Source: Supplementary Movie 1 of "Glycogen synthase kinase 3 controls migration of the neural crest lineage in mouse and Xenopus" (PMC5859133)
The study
The authors reduce GSK3 activity with drugs or gene deletion in frog and mouse neural crest, in embryos and in cultured explants, and examine the cells' behaviour and cytoskeleton.

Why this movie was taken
It is the untreated control for a companion movie of explants given the GSK3 inhibitor BIO (0.5 µM). Xenopus laevis embryos were injected at the two-cell stage with mRNA encoding LifeAct-GFP, which labels filamentous actin (green; unbound probe also gives a diffuse signal in the cytoplasm). Neural crest was dissected at stage 17 and cultured for 8 hours before imaging; the methods describe plating frog explants on fibronectin-covered slides. Single panel, green channel only, 11 frames. Frame interval, total duration and scale are not given, and no clock or scale bar is visible in the first and last frames. The main text also cites this movie beside mouse explants, but the supplementary description says Xenopus.

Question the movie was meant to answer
How do the shape, actin, protrusions, contacts and positions of untreated neural crest cells behave over time in culture?

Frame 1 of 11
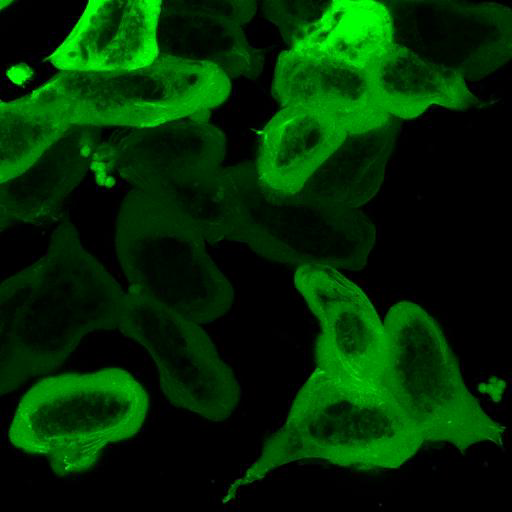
These are Xenopus neural crest cells, a migratory embryonic population that gives rise to much of the face and the peripheral nervous system. From other work, Rac and Arp2/3-driven actin assembly pushes out broad lamellipodia, integrins grip fibronectin, and actomyosin contraction pulls in the rear. Contacts between cells also steer them: in contact inhibition of locomotion, colliding cells collapse protrusions and repolarize away from each other. The study asks whether GSK3 is needed for this cytoskeletal control, and these untreated cells set the baseline for the BIO-treated explants.

After 8 hours in culture the explant has already spread into a loose sheet, with cells in overlapping clusters and gaps between them. One bright cell at lower left looks isolated, but one flank lies against, or very close to, a dim neighbour. LifeAct-GFP level differs greatly between neighbours, probably because they inherited unequal mRNA, so brightness cannot be compared as actin content. Much of the signal is diffuse cytoplasmic probe around dark interiors, probably nucleus and yolk. Filament bundles run along some cell margins and across the base of the bright lower-left cell's small protrusion, suggesting tension-bearing actin. In the three-cell cluster, one cell extends a long, thin process and another a spiked, fan-like corner; a single frame cannot show whether either is advancing or retracting.

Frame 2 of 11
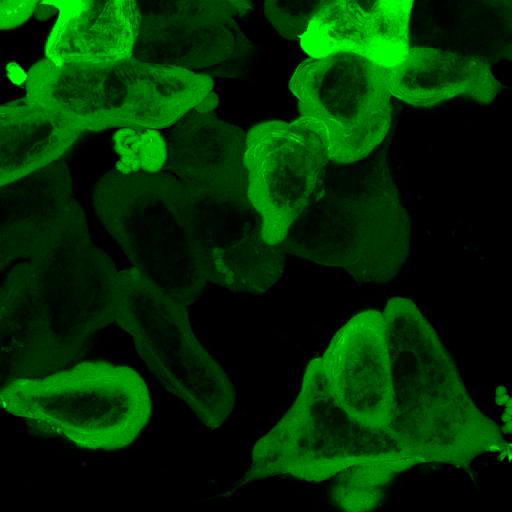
The cells keep rebuilding their front-rear organization, replacing protrusions faster than the frames sample them, so intermediate steps are missing. The bright lower-left cell has lost the small protrusion spanned by actin bundles and now tapers toward a bright-tipped process on another side. A dim neighbour lies against that tapered side, so contact could have influenced the repolarization; the process itself could be a new front or an adherent tail.

In the three-cell cluster, the long process is withdrawing: its cell body has pulled back, leaving a fine thread, probably a retraction fibre still stuck to fibronectin. The upper cell has also rounded up and lost its extension, while a blunt, out-of-focus lobe has appeared below a bundled actin margin, so it probably sits at another height. The cells nevertheless stay together, so remodelling does not require separation.

Higher up, a cell has swapped its small spike for a rounded lobe and shows curved actin bundles around its body, consistent with cortical contraction. Its neighbours have partly drawn apart, compatible with contact repulsion but not proof of it. A grape-like clump of round vesicles now stands where there were only a few beads, possibly a blebbing fragment of a damaged cell.

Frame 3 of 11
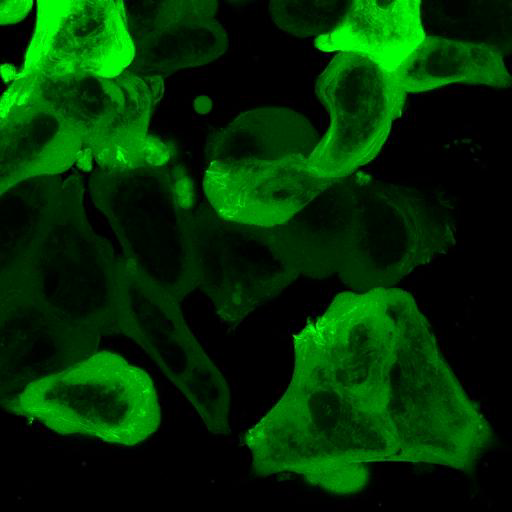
The cells are re-spreading, and their new actin-rich edges mostly face open space. The central cell that had rounded up with a lobe has resorbed that lobe and flattened into a broad front with short filament bundles. Its opposite end tapers to the neighbour above, which has itself stretched into a curved, bundle-lined shape. A front opposite a contact fits contact inhibition of locomotion, although the two cells still touch. A dim cell beside them has replaced a smooth edge with a spiky one on its free side, probably through local actin assembly on new adhesions.

In the three-cell cluster, the rounded upper cell has spread again with a ruffled corner, and the long thread is gone, so its rounding was temporary. The group stays joined above its bundled margin.

The bright lower-left cell's tapered process, still against its dim neighbour, has shortened while the opposite broad side advanced slightly, favouring a tail.

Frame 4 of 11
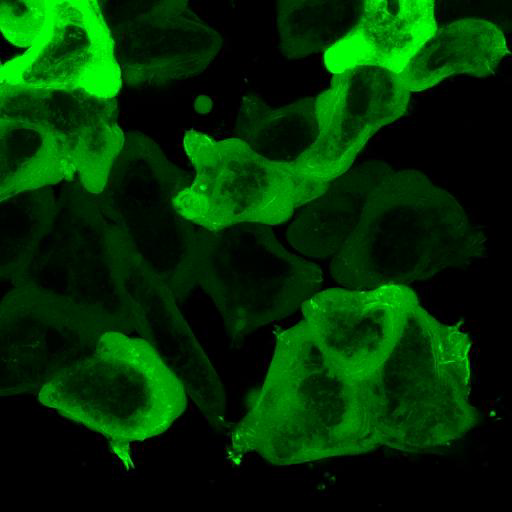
The cells are moving by extending some edges and withdrawing others. The bright cell at lower left has shifted bodily: its broad side advanced to the elongated dim neighbour while its tapered end followed, which strengthens the tail reading. It also put out a small forked, actin-rich process sideways, so its polarity is not locked to one front.

The central cell's broad front has split into two lobes with a concave edge between them, the lower one reaching the dim cell ahead. Local arrest or retraction between two advancing regions would explain this, and contact may contribute. Its rear still joins the curved neighbour.

In the three-cell cluster, the upper cell has compacted again, its ruffled corner reduced to spikes. The lower lobe no longer shows below the bundled margin, while a blurred bulge now shows at the left cell's flank, so something out of focus may lie under or over that cell. A filament-rich, spiky ruffle now lines the right cell's free side, so protrusion changes place while the contacts hold.

Elsewhere, contacts are changing: a gap has opened between central dim cells, while one between dim cells at left has largely closed.

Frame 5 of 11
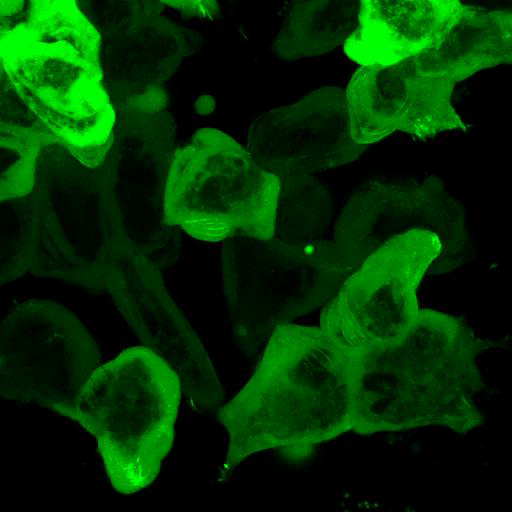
The cells are turning small exploratory protrusions into new fronts, and some contacts are giving way. In the bright lower-left cell, the small forked process has been replaced by a broad lobe with filaments radiating near its tip, while the tapered end has drawn in. The side process therefore probably stabilized, perhaps through new adhesions, and redirected the cell, with contraction pulling in the old tail.

The central cell has separated from the curved neighbour. It has resorbed its two lobes and become compact, with parallel actin bundles across one bulging side. The neighbour has withdrawn toward the bright cell above and now carries a spiky, actin-rich front on its free side, away from the lost contact. That fits contact inhibition of locomotion, although the break itself fell between frames.

In the three-cell cluster, the upper cell has elongated outward over a dim neighbour, keeping arc-shaped bundles near its base, where it still touches its partners. The right cell's ruffle has collapsed to fine projections.

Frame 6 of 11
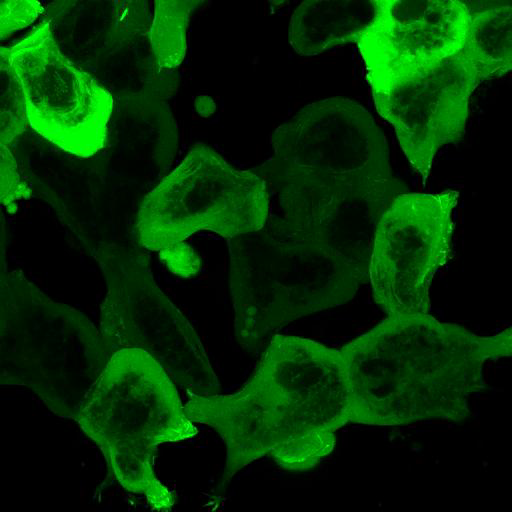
The cells are giving up some contacts while opening others. In the three-cell cluster, the upper cell has let go of its left partner and moved outward, holding the right cell only by a narrow base. Actin-rich ruffles line its outer side, which suggests Rac-driven protrusion is pulling it off, with arcs along its flank probably bearing tension. The left cell has pushed a process onto the flank of the bright lower-left cell and now touches it; just beside that contact the lower-left cell has grown an actin-rich point. The point could therefore be a response to contact, but the order is unseen.

That lower-left cell's broad lobe has narrowed to a bright-tipped stalk beside fine retraction fibres, so its front has thinned but still lies on the same side.

The central cell has replaced its bundled bulge with a concave margin and a rounded, lobed bleb-like body, which cortical contraction could produce, though cell damage is possible. A left-edge cell carries a clump of small beads, either blebs or adhering fragments. The lower body at the cluster's margin, a blurred bulge in the previous frame, has come into focus with an actin rim; a separate, partly covered cell would explain this better than a new bleb.

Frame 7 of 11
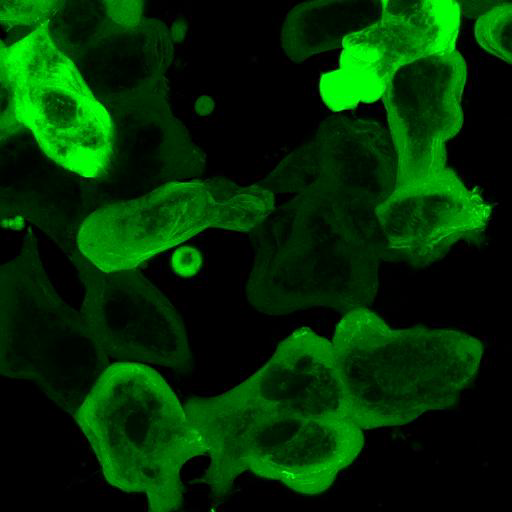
The upper cell of the cluster has completed its escape and exchanged one partner for another. It has detached from the right cell and met the cell above, whose pointed process has become a broad, bundle-lined neck joined to it. The escaping cell keeps spiky ruffles on its free side, with actin bundles crossing its lower body, so any repulsion at the new contact is not yet visible. The right cell has drawn in its long outer process and formed a rounded lobe near the lost contact, perhaps after tension was released. The brightest cell, next to the new partner, has pushed out large, smooth, rounded lobes toward open space, which look more like pressure-driven blebs than lamellipodia.

The bright lower-left cell and the cluster's left cell have widened their contact, with actin puncta at the junction, perhaps a forming adhesion or remnants of the protrusions that met there.

The central cell has stretched out with lengthwise bundles, leaving a detached, ring-like body where its bleb-like lobe was. It probably shed a fragment yet remained motile, arguing against lethal damage. The cluster's lower body now contains its own dark interior, supporting a separate cell emerging from beneath.

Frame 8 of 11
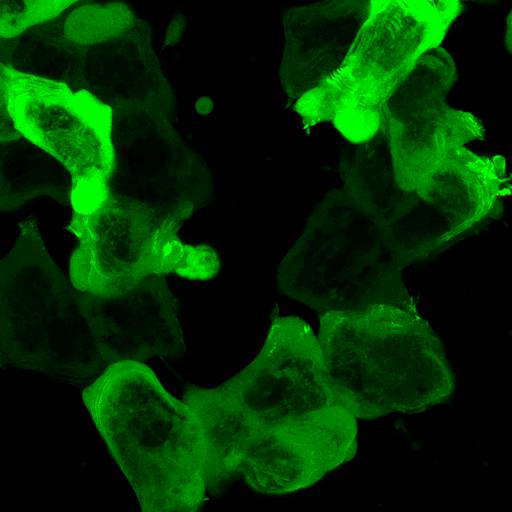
The escaping cell and its new partner are turning their protrusive activity away from each other. The bundle-lined neck between them is gone. The partner has sent out a ruffled, actin-rich fan on its free side, while the escaping cell has ruffles on its outer edge and long, curved bundles behind them. Contact inhibition of locomotion would explain this, probably through Rac activity shifting to the free edges, but the cells still touch or overlap. The brightest cell beside them has moved its body toward the central gap and put out a spiky process next to a smooth lobe, so actin-rich and rounded protrusions share one front.

At lower left, the contact has instead broadened: the gap beside the junction has closed and its puncta have faded, so the touch now looks more like a stable apposition than a repulsive collision.

The central cell has contracted, losing its lengthwise bundles, and the bright cell above now reaches it with a rounded lobe. A lobed stalk now joins the central cell to the round body, which has shifted outward by more than half its own width. The body may have stayed tethered or been caught again and pushed, so a shed fragment is uncertain.

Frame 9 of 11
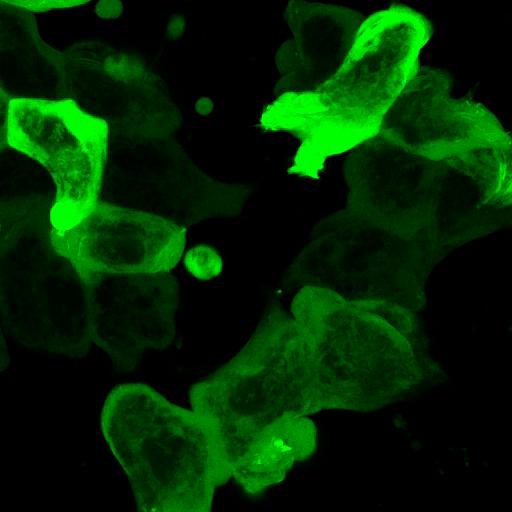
The brightly labelled cell beside the escaping pair is migrating into open space. Its smooth, rounded lobe has been replaced by a flattened process with a ragged, actin-rich end, its neighbouring lobe has extended further, and its trailing end has moved in the same direction. Actin assembly is probably driving both processes while contraction brings up the rear. A dim cell at left is also pushing a tapered process into the same central gap.

The escaping cell and its partner have not separated. Both have shifted outward, the escaping cell now partly leaving the field, and the partner has spread a broad, fringed front over free substrate with a dense band along their shared border. This weakens my reading of repulsion and looks more like joint outward movement.

The central cell has smoothed into a compact shape rimmed by actin bundles and has withdrawn the stalk. The round body stayed in place behind a narrow gap, which favours a shed fragment after all. In the cluster, the lower cell has shrunk and crumpled, with bright actin patches, while the contacts hold.

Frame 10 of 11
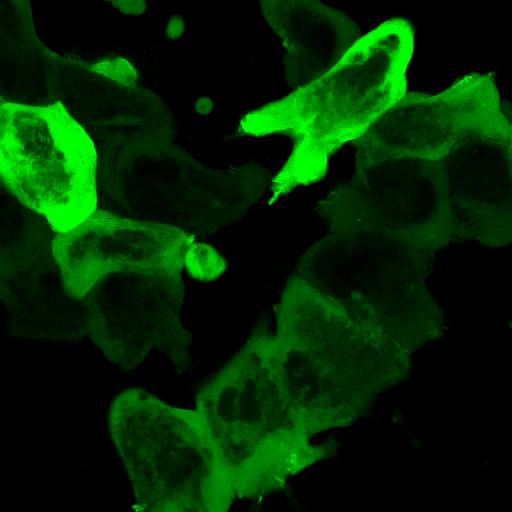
The cells are re-spreading, and their contacts are being rebuilt. The bright migrating cell has lengthened into the central gap: its ragged process has narrowed, its second process has grown a finger-like end, and its rear has slimmed. The dim cell opposite has advanced too, and its tip now abuts the finger-bearing process over a short stretch. Neither has visibly recoiled, so this new contact has not yet shown contact inhibition.

At left, the bright cell has absorbed its lobe and bend into a broad body while keeping its junction. Fine actin bundles run through the central cell beside that junction, probably carrying tension. The central cell's small actin-rich tip touches the round body again, so whether the body is a shed fragment or a tethered one stays open.

The cluster's lower cell has flattened and sent out a forked process, so its crumpling was reversible. The right cell has spread along its upper neighbour, with puncta at their border that may be adhesions. The escaping cell is no longer clearly in view at the field edge; its partner has lost the fringed front and points a ruffled process elsewhere, so whether they kept advancing together cannot be judged.

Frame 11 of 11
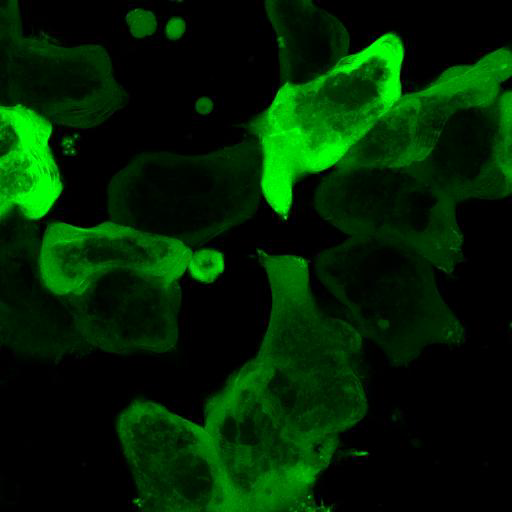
The cells have lengthened the new central contact while breaking others at left. The dim cell has broadened against the bright migrating cell, and their shared border is now about four times longer. The bright cell's upper process has shrunk to a small taper, while its second process runs along the dim cell's side with its tip in free space. Local collapse with continued protrusion elsewhere fits contact inhibition of locomotion, but the order of events is unseen and the pair has not separated.

The left bright cell has drawn back toward the field edge, opening a wide gap to the dim cells and a narrow one to the central cell, so that junction has ended. Curved actin bundles face the wide gap in it and in the dim cell above, probably reflecting contractile tension. Small puncta remain between them, perhaps shed membrane. The bright lower-left cell, by contrast, still adjoins the cluster.

The cluster's right cell has partly left its upper neighbour and sent a broad column into the central gap, with actin spikes at its flat tip. The lower cell's forked process is gone; a bright streak beyond it may be a retraction remnant. Untreated cells thus keep protruding, contracting and exchanging contacts to the end.

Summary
Neural crest cells migrate by coupling actin-driven protrusion to adhesion and rear contraction, while contacts with neighbours can redirect where they protrude (known from other work). No clock is given, so events are timed by frame. The explant begins as a loose sheet of overlapping cells (frame 1). Individual cells round up and re-spread (frames 2–3), swap small processes for lobes (4–5) and lose old tails as new edges form. The three-cell cluster first remodels while joined; its upper cell then narrows its attachment (6), detaches and meets another cell (7). Meanwhile the lower-left cell turns toward a new lobe (4–5), keeps moving that way, and is touched by the cluster (6), staying in contact to the end. The central cell forms a round body (6) that persists beside it. The brightest cell advances into open space from frame 7, its front crossing about a quarter of the field between frames 5 and 11, and abuts a dim cell (10). Finally another contact breaks at left, and a cluster cell sends a broad column into the central gap (11). Actin bundles, ruffles and spikes move with these changes.

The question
The movie answers this partly. Untreated cells change shape repeatedly and keep forming and withdrawing lobes, ruffles and thin processes throughout (frames 1–11). LifeAct-GFP marks bundles along flanks and concave margins, and spikes or ruffles at many free edges (4, 6, 9, 11). Contacts are dynamic but not uniformly brief: some break within a few frames (4–7, 9–11), while others hold (6–11). Cells also shift bodily (3–11), and a stationary object in the field shows that this is not stage drift. Contact inhibition of locomotion fits several events but is not proven, because contacts and breaks fall between sparse frames. Speeds cannot be measured without interval and scale, and nothing here tests GSK3 without the BIO companion.

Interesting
1. A round body appears attached to the central cell (frame 6), stands free as an actin-rimmed ring (7), is joined by a stalk and displaced (8), then stays in place while the cell withdraws and touches it again (9–11). It could be a shed fragment, a tethered lobe or a dying cell's remnant; shedding is likely but uncertain. Faster 3D imaging with membrane, DNA and caspase markers would distinguish these.

2. Contact lifetimes differ: the upper cell leaves its cluster, while the lower-left cell and its new partner stay joined for frames 6–11. This could reflect differing cadherin type or crowding; in Xenopus neural crest, most migratory cells separate after collision, whereas most premigratory, E-cadherin-expressing cells stay in contact (PMC4552721). The difference is clear, its cause here a guess. Tracking many pairs with E- and N-cadherin reporters, then altering E-cadherin, would test it.

3. A body at the cluster's lower margin appears as a blurred lobe (2–3, 5), comes into focus (6), shows its own dark interior (7), crumples (9), then flattens with a forked process (10). It may be a cell emerging from under others and surviving strong contraction. I am moderately confident that it is a separate cell. Nuclear labelling with 3D imaging would settle that; ROCK inhibition would test whether contraction causes the crumpling.

